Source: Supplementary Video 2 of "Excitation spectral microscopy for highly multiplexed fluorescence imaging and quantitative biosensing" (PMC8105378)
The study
The authors scan the excitation wavelength of a wide-field microscope in step with the camera, keep one fixed emission band, and computationally unmix overlapping fluorophores in cultured cells.

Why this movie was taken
It is a close-up of part of one live COS-7 cell with six labelled targets; no drug treatment is mentioned. Labels: LipidSpot 488 (lipid droplets), SYBR Green (mitochondrial DNA), Mito-PhiYFP (mitochondrial matrix), WGA-CF532 (cell membrane), LysoBrite Orange (lysosomes), tdTomato-ER3 (endoplasmic reticulum, ER). Left: all six channels. Right: same region and times without cell membrane and ER. No colour key is given; comparing panels, blue and yellow are the removed channels (probably membrane and ER, respectively). Red is probably mitochondrial matrix, with pale or cyan spots probably mitochondrial DNA; green and magenta are probably lipid droplets and lysosomes, but which is which is unsure. One unmixed image every 0.8 s; printed clock -48.8 to 48.0 s. Scale bar 2 µm.

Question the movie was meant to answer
How do the labelled structures move, change shape and sit relative to one another over time?

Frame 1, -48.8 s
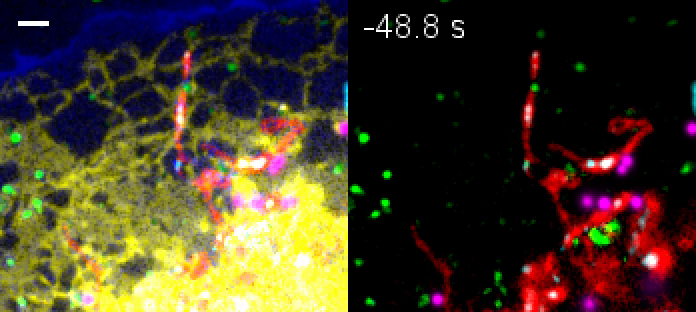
This is the thin margin of a living COS-7 cell, where organelles share a shallow layer of cytoplasm and touch often. The ER here is one continuous membrane system, drawn out by motors and microtubules and joined by fusion. Mitochondria travel on the same tracks, divide and fuse, and carry their DNA in compact nucleoids. Lysosomes shuttle along microtubules, while lipid droplets store fat and often dock on ER and mitochondria. No treatment is reported, so the movie asks how these parts move and meet at rest.

The ER forms an open polygonal network of tubules just behind the plasma membrane and becomes dense inward, where the cell is probably thicker. One slender mitochondrion, about 8 µm long, points toward the cell edge, probably along microtubules; its matrix signal is interrupted near its outer end, where a small body sits that carries the same marker as the scattered irregular vesicles, so probably a lysosome. The mitochondrion may be constricted there or already two mitochondria. A neighbour curls into a hook, and bright nucleoids sit at intervals within the tubules. Large, round, even bodies, probably lipid droplets, line up against mitochondria; the smaller, scattered, irregular ones are then probably lysosomes. Whether these are true contacts or chance overlap, a still frame cannot say.

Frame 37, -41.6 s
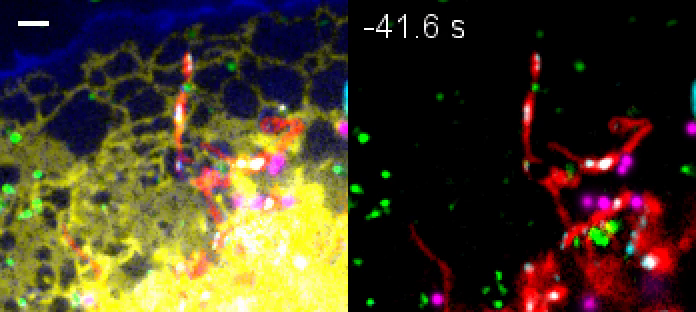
The ER holds its arrangement over these seconds. The polygons behind the plasma membrane keep their junctions, and the dense patch inward of the large polygonal gap keeps its ladder of short tubules and oblique strands; these flicker from image to image no more than featureless ER of similar brightness, so no rearrangement is shown. The only suggestion of change is at the large gap's outer corner, where a bounding tubule shifts slightly. In STED work in living cells, densely packed, fast-moving tubules can pass for sheets (PMC6314542); motion that fine would be invisible here.

The long mitochondrion barely moves, though the outermost nucleoid slides roughly 0.3 µm inward from its tip. In the interruption, faint matrix signal comes and goes above background beside the probable lysosome, which fits a very thin bridge between the two parts, although blur from both ends adds to it. The probable lysosome stays put, which favours a lasting association over a chance passage; no division is seen. The probable lipid droplets keep their places beside mitochondria, consistent with tethering, and the probable lysosomes only jostle.

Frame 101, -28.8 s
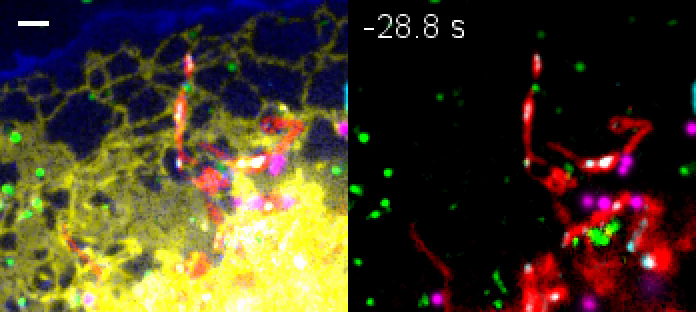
The ER stays in place while two of its openings begin to grow slowly. The edge of the dense sheet bordering the large gap starts to recede toward the cell's left flank, and the small opening inward of the long mitochondrion enlarges by roughly half. The strands of the patch and the polygons around them otherwise persist, so the membrane probably shifts gradually at a few edges and is not being reshuffled throughout. A sheet edge can recede by tubule pulling or by membrane flowing elsewhere; the frames do not distinguish these.

The mitochondria are also steady. A thin matrix thread links the long mitochondrion's inner end to the knot beside it, and has done so since the start; it could be a fine connection or close apposition, since no matrix mixing is seen. The outer interruption and its probable lysosome persist, with faint matrix signal still appearing between the two parts and no widening.

The probable lipid droplets stay beside the same mitochondria. In the lower cluster, the probable lysosomes draw into an elongated streak, either vesicles lining up on a microtubule or one extending a tubule.

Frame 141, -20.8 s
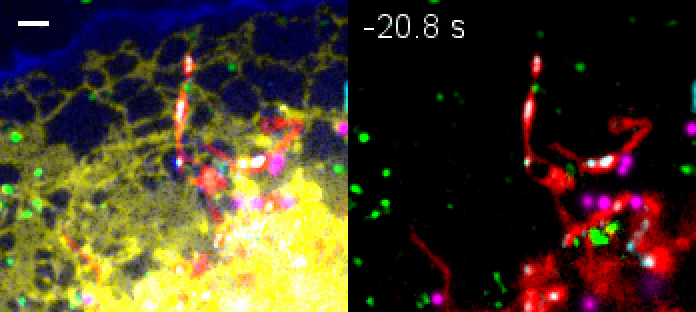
The long mitochondrion's inner end now carries two fine matrix extensions toward the knot. The lower thread reaches it as before, and a second, short branch above it, faint and patchy at first, has become a steady stub, so that together they outline a small open loop. Another thread runs from the knot toward the mitochondria deeper in the cell, as it has from the beginning, in and out of sharpness. These could be narrow matrix bridges or tubules drawn out along microtubules, but end-to-end contact would look the same. Nucleoids hold their places, including the one at the long mitochondrion's inner end.

The ER patch keeps its strands and gaps. The dense sheet continues to recede slowly from the large gap, the clearest lasting change in the ER here.

The probable lysosomal streak in the lower cluster persists. In the larger perinuclear-side cluster, one member overlaps mitochondrial matrix signal, as it has since the start, so this is a lasting neighbour and no new meeting; contact is unproven. The probable lipid droplets remain stationary.

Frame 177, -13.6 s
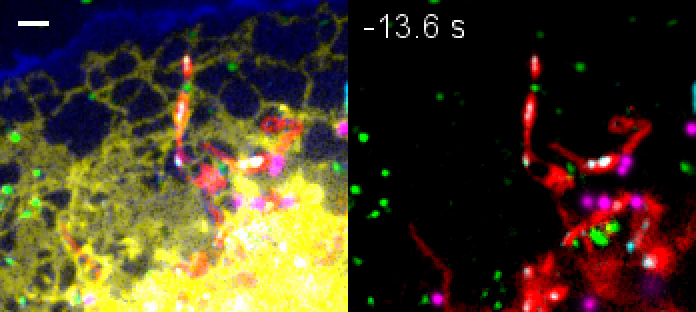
The organelles of this margin mostly hold their positions, which points to a well-anchored layout on the scale of seconds. The ER patch keeps the same oblique strands, cross-links and cytoplasmic gaps, and the strand from the thin mitochondrion's tip toward the large gap remains along its route. The one ER change is at the large gap's outer side, where a tubule and its junction shift as the dense sheet's edge recedes, so the small polygon beside it changes shape.

The probable lysosomes of the lower cluster separate: the elongated streak has split into distinct spots by -13.6 s, favouring vesicles lying in line over one long tubule. Those in the larger perinuclear-side cluster jostle over short distances, with no long directed run.

The mitochondrial threads persist. In the long mitochondrion's interruption, matrix signal is clear around -20 s and close to background around -15 s, so any bridge there is near the limit of detection. The probable lysosome stays beside it, and the probable lipid droplets keep their neighbours. This persistence favours lasting associations, but does not show matrix continuity or tethering.

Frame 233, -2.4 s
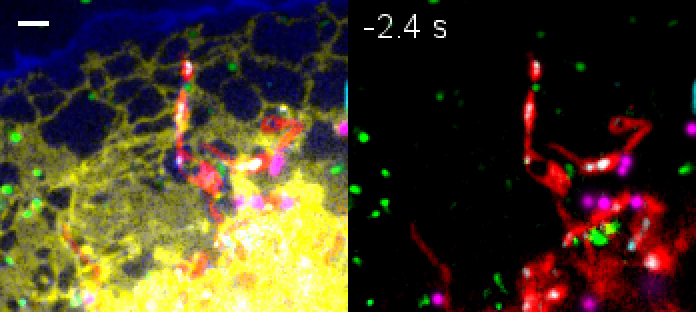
The outer part of the long mitochondrion begins to move inward. Its bright, nucleoid-bearing body shifts about 0.3 µm toward the probable lysosome, leaving a faint matrix thread at the tip, so matrix and nucleoid slide together while a thin tubule stays behind. In the interruption the matrix signal is close to background around -10 s and returns by about -3 s as the outer part approaches. A pull from a motor, or matrix redistributing under tension, could produce this; no division is seen. The inner segment's slender shaft also brightens toward the end, probably because more matrix lies within it, though a small focus change would look similar. At the inner end the nucleoid creeps slightly outward and the knot lengthens.

The ER changes little and slowly. The patch keeps its strands, one cytoplasmic gap deeper in the patch narrows to about half its area, and the dense sheet continues to recede from the large gap. The probable lipid droplets stay beside their mitochondria and the probable lysosomes only jostle locally.

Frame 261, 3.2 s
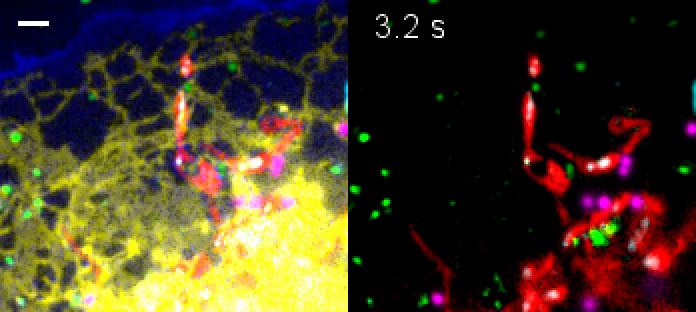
The long mitochondrion probably begins to divide at its interruption. Until 0.8 s the outer part keeps sliding inward and its matrix signal almost meets the inner segment across the probable lysosome. At 1.6 s mitochondrial DNA signal stretches from the outer part up to the lysosome. At 2.4 s the matrix signal between the two parts falls to background, a streak of DNA signal appears at the inner segment's outer tip, and the outer part springs back toward the cell edge. Sudden separation of a structure under tension would give this sequence, and DNA may have been drawn along the bridge into both sides. A matrix label cannot show whether the outer membrane is cut.

ER rings much of the lysosome at this place, so three organelles meet there. In other cells, ER recruits lysosomes to mitochondrial division sites in a three-way contact (PMC8429648); here contact and the division machinery are not labelled.

Elsewhere the ER patch, the loop at the inner end, the probable lipid droplets and the other probable lysosomes show little change.

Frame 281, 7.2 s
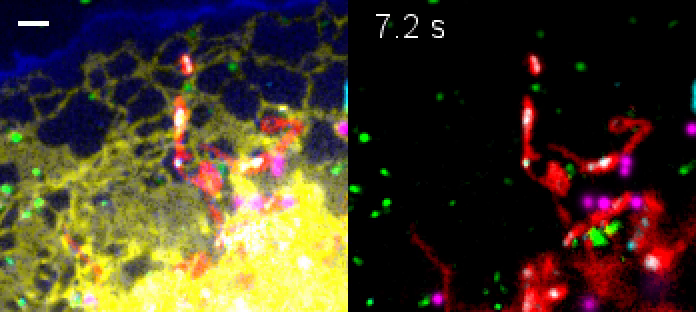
The two parts of the long mitochondrion recoil from each other, which supports division. The outer part moves back toward the cell margin and tilts, and from 4.0 s the inner segment's outer tip withdraws about 0.4 µm with its nucleoid. The stretch between them grows to about 1.2 µm, roughly twice its width before 0 s, and no matrix signal is left in it. The probable lysosome stays put between the two tips. Meanwhile the inner segment's shaft brightens to about twice its starting level and looks slightly thicker, as expected if a stretched tubule relaxes and its matrix fills the freed length; better focus could contribute. In other COS-7 cells, tensile force alone can drive mitochondrial fission at ER-wrapped sites (PMC10998583), so a pulled bridge is a plausible cause, but no force is measured here. A remaining bridge of membrane without matrix also cannot be excluded.

The stub of matrix at the inner end still projects toward the knot. The ER patch and its gaps stay as they were, and the probable lipid droplets and other probable lysosomes barely move.

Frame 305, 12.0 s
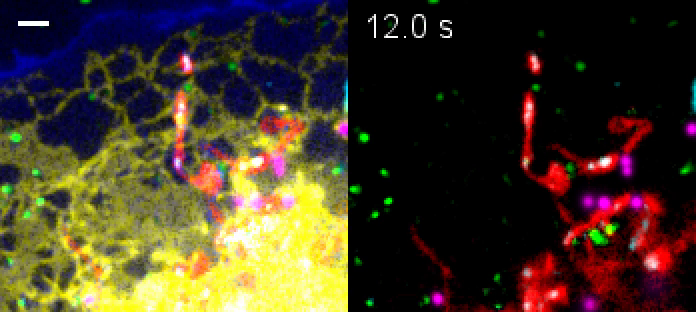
The long mitochondrion's inner segment stretches outward again but does not rejoin the outer part. From 7.2 to about 10.4 s its outer tip advances about 0.3 µm and its nucleoid moves almost half a micrometre toward the cell edge, while the inner-end nucleoid stays nearly still, so the shaft between them lengthens and thins. The matrix-poor stretch narrows to about 0.9 µm and still contains the probable lysosome, yet the matrix signal there stays at background and the width remains above its earlier value. The loss of the bridge therefore outlasts the recoil, which strengthens the case for division. The renewed reach may be a motor-driven extension.

At the inner end, the short stub that pointed toward the knot withdraws between 7.2 and 8.8 s, just as the outer tip advances, leaving only the lower thread and opening the loop. The shared timing suggests that matrix and membrane moved along one tubule.

The ER patch is steady. A faint probable lysosome beside one of its gaps fades by 12 s, perhaps leaving focus. The pair of probable lipid droplets beside the hook-shaped mitochondrion pivots, staying attached to its neighbourhood.

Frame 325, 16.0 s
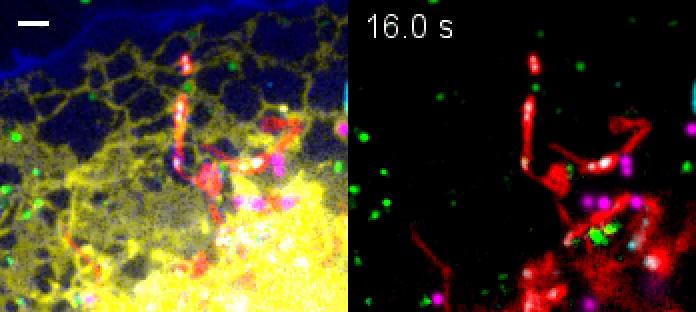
The long mitochondrion's inner segment reaches its greatest outward extent of this excursion and then starts to withdraw. Around 13.6-15.2 s a faint extension of its nucleoid signal points to the tip, as if mitochondrial DNA were being drawn along with the advancing end; then the tip moves back by about 0.2 µm and the stretch separating it from the outer part widens again. No matrix signal returns there, so the two parts still look separate, with the probable lysosome between them. The outer part's DNA lies in two close spots, as it has at many earlier moments, so two neighbouring nucleoids probably share this short mitochondrion.

The ER keeps its arrangement, including the long strand from the thin mitochondrion's tip toward the large gap and the openings beside the long mitochondrion. Such steadiness suggests that the larger ER strands are anchored, perhaps along microtubules, which are not labelled. A faint probable lysosome returns beside a gap in the patch from 15.2 s, probably re-entering focus in the same place. The probable lipid droplet pair beside the hook-shaped mitochondrion has swung past the point where its members lay in line.

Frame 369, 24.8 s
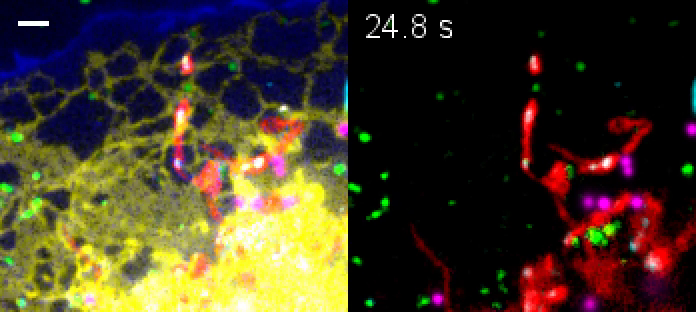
The long mitochondrion's inner segment settles back from the place where it probably divided. Its nucleoid slides inward by about 0.3 µm by 18.4 s and its tip keeps withdrawing, so the matrix-free stretch grows from about 1.2 to 1.5 µm. The outer part stays near its post-recoil position, and the probable lysosome remains in the stretch, closer to neither partner than before. Retraction that lasts this long fits two separate mitochondria whose ends have relaxed, more than one mitochondrion being stretched and released. The segment's outer end also leans slightly to one side.

The ER patch keeps its strands, and the strand from the thin mitochondrion's tip stays on its route. The large gap has widened to about 12 µm², from about 10.5 µm² at the start, because the dense sheet on its flank has receded about half a micrometre; otherwise its borders hold.

Deeper in the cell, the nucleoid signal at one mitochondrion's outer end begins to fade from about 21 s. Several probable lysosomes there brighten, probably by moving into focus, while the probable lipid droplets stay beside their mitochondria.

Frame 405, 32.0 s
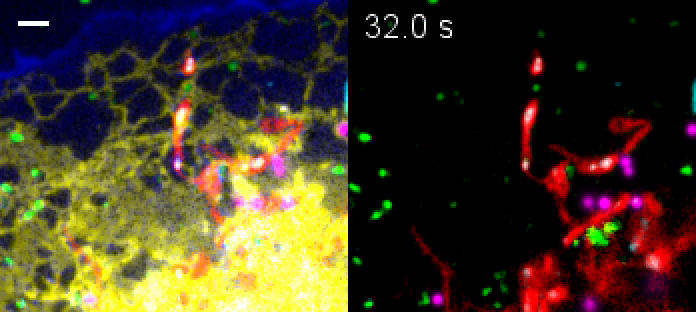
Deeper in the cell, one mitochondrion stands out more clearly as a rod beside the clustered probable lysosomes, while the DNA signals on it fade. Its course does not straighten measurably, so a small shift into focus is the simplest reading of the sharper outline. The nucleoid at its outer end is mostly lost from view, and the one along its middle has faded almost entirely. Nucleoids in the long mitochondrion keep their signal, so this is no general loss of dye; local bleaching, dye release or movement out of focus could explain it, and loss of DNA is not shown.

The long mitochondrion's two parts stay about 1.4 µm apart, with the probable lysosome between them and no matrix signal returning, so the separation is stable. The loop at the inner end stays open, with only the lower thread reaching the knot.

The ER patch keeps its strands and gaps, and the receding sheet edge at the large gap has nearly stopped. The patch's small probable lysosome and the probable lipid droplets stay essentially in place.

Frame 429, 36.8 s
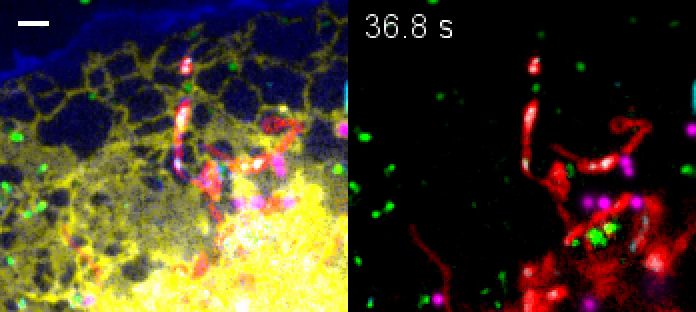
One probable lysosome near the cell's left flank sets off after long standing still. It edges along from about 34 s and by 36.8 s has moved about half a micrometre from its place at 32.0 s, away from the flank, with its fastest step near the end. A short motor-driven run along a microtubule is likely, since its neighbours hardly move. Within the ER patch, the small probable lysosome that sat at the edge of a gap is gone by 34.4 s, and a faint spot is present about 1.5 µm deeper in the patch from the same time; it may be the same vesicle, but the link is uncertain.

The ER around these vesicles does not visibly change. The strand toward the large gap, the oblique strands and the main gaps all persist, so vesicles can pass through this dense network without rearranging it on a scale visible here.

The long mitochondrion's two parts remain apart, with the probable lysosome between them, and the deeper mitochondrial rod stays distinct. The probable lipid droplets keep their neighbours.

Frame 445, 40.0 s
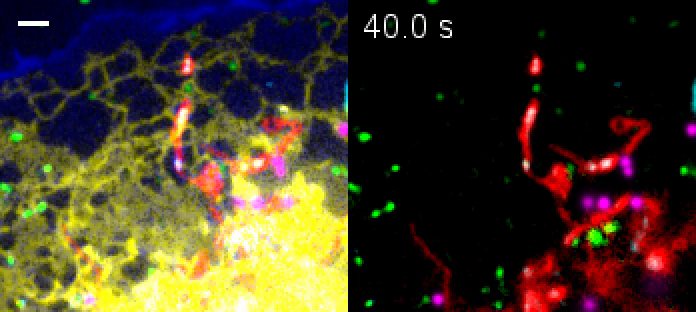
The probable lysosome near the cell's left flank completes its short run and stops. It travels about 0.3 µm more by 38.4 s, then holds its place to 40.0 s, so its movement since 32.0 s adds up to about 0.9 µm in a stop-and-go pattern typical of motor-driven vesicles. The faint spot in the ER patch also stays where it appeared.

The long mitochondrion's inner segment begins to bow sideways near the middle of its shaft, by less than 0.2 µm at 40.0 s, where ER signal overlaps it. An ER tubule could be pulling there, but motors acting on the mitochondrion would look the same. Its outer tip and the separated outer part stay put, with the probable lysosome between them and no matrix signal returning.

The ER patch itself is unchanged: its oblique strands and gaps persist, and the opening inward of the long mitochondrion stays open. The bow therefore forms without a visible local rearrangement of ER. The deeper mitochondrial rod keeps its outline, and the probable lipid droplets remain beside their mitochondria.

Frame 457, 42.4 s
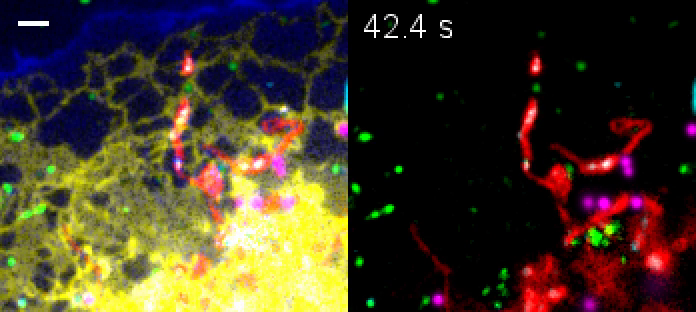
The bow in the long mitochondrion's inner segment sharpens into a small sideways kink. Its peak comes at 41.6 s, about a quarter of a micrometre from the straight course, while both ends of the segment stay nearly fixed, so the force acts locally on the shaft. Faint DNA signal, hinted at from about 40 s, becomes distinct at the kink at 42.4 s. A local pull by ER or a motor would fit, and in other COS-7 cells nucleoids often sit where ER contacts mitochondria and thin tubules are drawn out (PMC7478960); here the DNA could also be a nucleoid coming into focus. The kink begins to relax by 42.4 s.

Near the cell's left flank, two neighbouring probable lysosomes draw close together into a streak, and the one that ran earlier moves slightly farther. The faint spot in the ER patch persists.

The ER patch, the gaps within it and the hook-shaped mitochondrion's loop show no clear change. The long mitochondrion's two parts stay separate, and the probable lipid droplets stay where they were.

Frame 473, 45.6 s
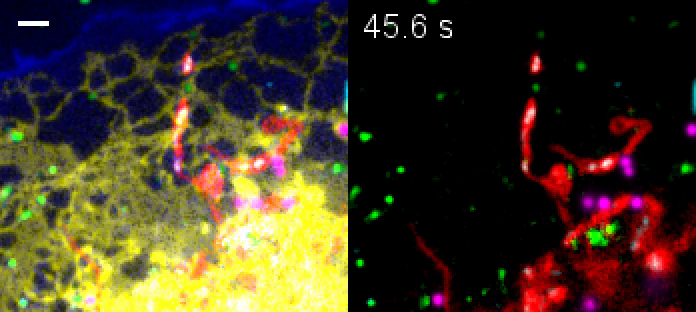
The long mitochondrion straightens again, so its sideways kink was a brief deflection that left its shape intact. The shaft has recovered most of the way by 45.6 s. The compact DNA signal at the kink weakens after 43.2 s, and by 45.6 s a faint streak of DNA signal lies along the shaft instead, perhaps a small nucleoid spreading or sliding within the relaxing tubule. Release of a local pull, followed by elastic recoil, would fit.

Near the cell's left flank, the streak of two probable lysosomes separates. The outer one moves about half a micrometre toward the cell edge between 43.2 and 45.6 s, in growing steps of up to 0.2 µm per image, while its partner barely moves. That is roughly 0.2-0.3 µm per second, suggesting a short motor-driven run, and it shows they were two vesicles lying close together. Another probable lysosome at the flank begins to lengthen by 45.6 s.

The ER patch keeps its strands and gaps, the hook-shaped mitochondrion's loop keeps its form, and the probable lipid droplets stay still.

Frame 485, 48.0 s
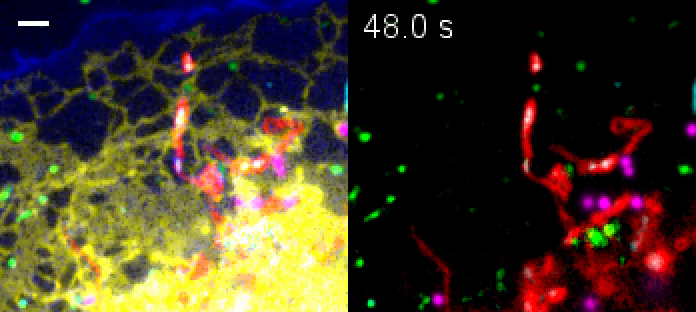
The probable lysosome at the cell's left flank stretches and shifts. Its length grows to about 1.3 µm by 47.2 s, from about 0.75 µm at 44.8 s, while its position moves about 0.3 µm inward. It may be extending a tubule, pulled by motors, or two vesicles may be separating. Its neighbour that made the short run toward the cell edge stays where that run ended.

The long mitochondrion finishes as two separated parts, about 1.5 µm apart, with the probable lysosome still between them and no matrix signal crossing. Its inner segment is smooth again, and the hook-shaped mitochondrion keeps its loop. The ER patch ends with essentially the strands and gaps it began with, and the probable lipid droplets hold their places.

Over the whole movie, the ER framework persists while one sheet edge slowly recedes, the long mitochondrion probably divides at a lasting lysosome- and ER-marked site, and lysosomes make short runs between long pauses. Most neighbours stay together. That fits tethering, but proximity alone cannot prove it.

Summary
This COS-7 margin combines a persistent ER framework with one sudden mitochondrial event. The polygonal network and the strands and gaps of the dense patch keep the same layout for 97 s; their second-to-second flicker is no greater than in featureless ER. Slow change is local: a dense sheet recedes about half a micrometre, enlarging the large gap from about 10.5 to 12 µm², mostly before 20 s.

The long mitochondrion probably divides at its interruption. Its outer part slid inward from about -13 s; mitochondrial DNA signal stretched toward the gap at 1.6 s, and faint matrix signal across it was lost by 2.4 s. Both parts then recoiled, and the gap widened from about 0.6 to 1.2 µm. The inner segment reached out again by about 10.4 s without rejoining, then withdrew, leaving about 1.5 µm. A probable lysosome stayed there throughout. A matrix stub at the inner end withdrew between 7.2 and 8.8 s, and a kink near 41.6 s was reversible.

Probable lysosomes mostly pause, with short runs: about 0.9 µm between 32.0 and 38.4 s, and half a micrometre between 43.2 and 45.6 s. Probable lipid droplets keep their mitochondrial neighbours, although one adjacent pair slowly reorients.

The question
The movie answers it partly. It shows motion and shape change: the ER layout is stable, one mitochondrion probably divides, and probable lysosomes move more than probable lipid droplets (compare -48.8, 0, 7.2, 12.0, 36.8 and 48.0 s). It also shows relative position: droplets remain beside mitochondria, a lysosome and ER mark the interruption, and nucleoids lie within matrix signal. It does not establish contact, tethering or outer-membrane scission, because wide-field overlap could be chance and only the matrix is labelled. Faster ER motion below the resolution cannot be excluded. Lysosome and droplet identities are inferred, though the same study's droplet movie supports the droplets. Microtubules are unlabelled, and one region of one cell cannot show what is typical.

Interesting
1. The probable division occurs beside a lysosome ringed by ER. In other cells ER recruits lysosomes to division sites (PMC8429648), and tensile force can drive fission at ER-wrapped sites (PMC10998583). Recoil and the lasting loss of matrix signal make me fairly sure the matrix separated; I am less sure the outer membrane did. Labelling the outer membrane and Drp1, and photoactivating matrix protein on one side, would test this.

2. DNA signal reached the interruption from the outer part at 1.6 s and marked the inner segment's tip at 2.4-3.2 s. A nucleoid may have been stretched or shared as the bridge broke. I am moderately sure of the signal and unsure of the cause, since signals overlap the lysosome there. A labelled nucleoid protein such as TFAM would test it.

3. The droplet pair beside the hook-shaped mitochondrion turns by about 45°, mostly between about 0 and 14 s, overlapping the mitochondrial recoil, without leaving. This suggests a flexible tether that allows pivoting; the shared timing may be chance. Three-dimensional imaging with and without a droplet-mitochondrion tether such as perilipin 5 would help, after checking whether these cells express it.

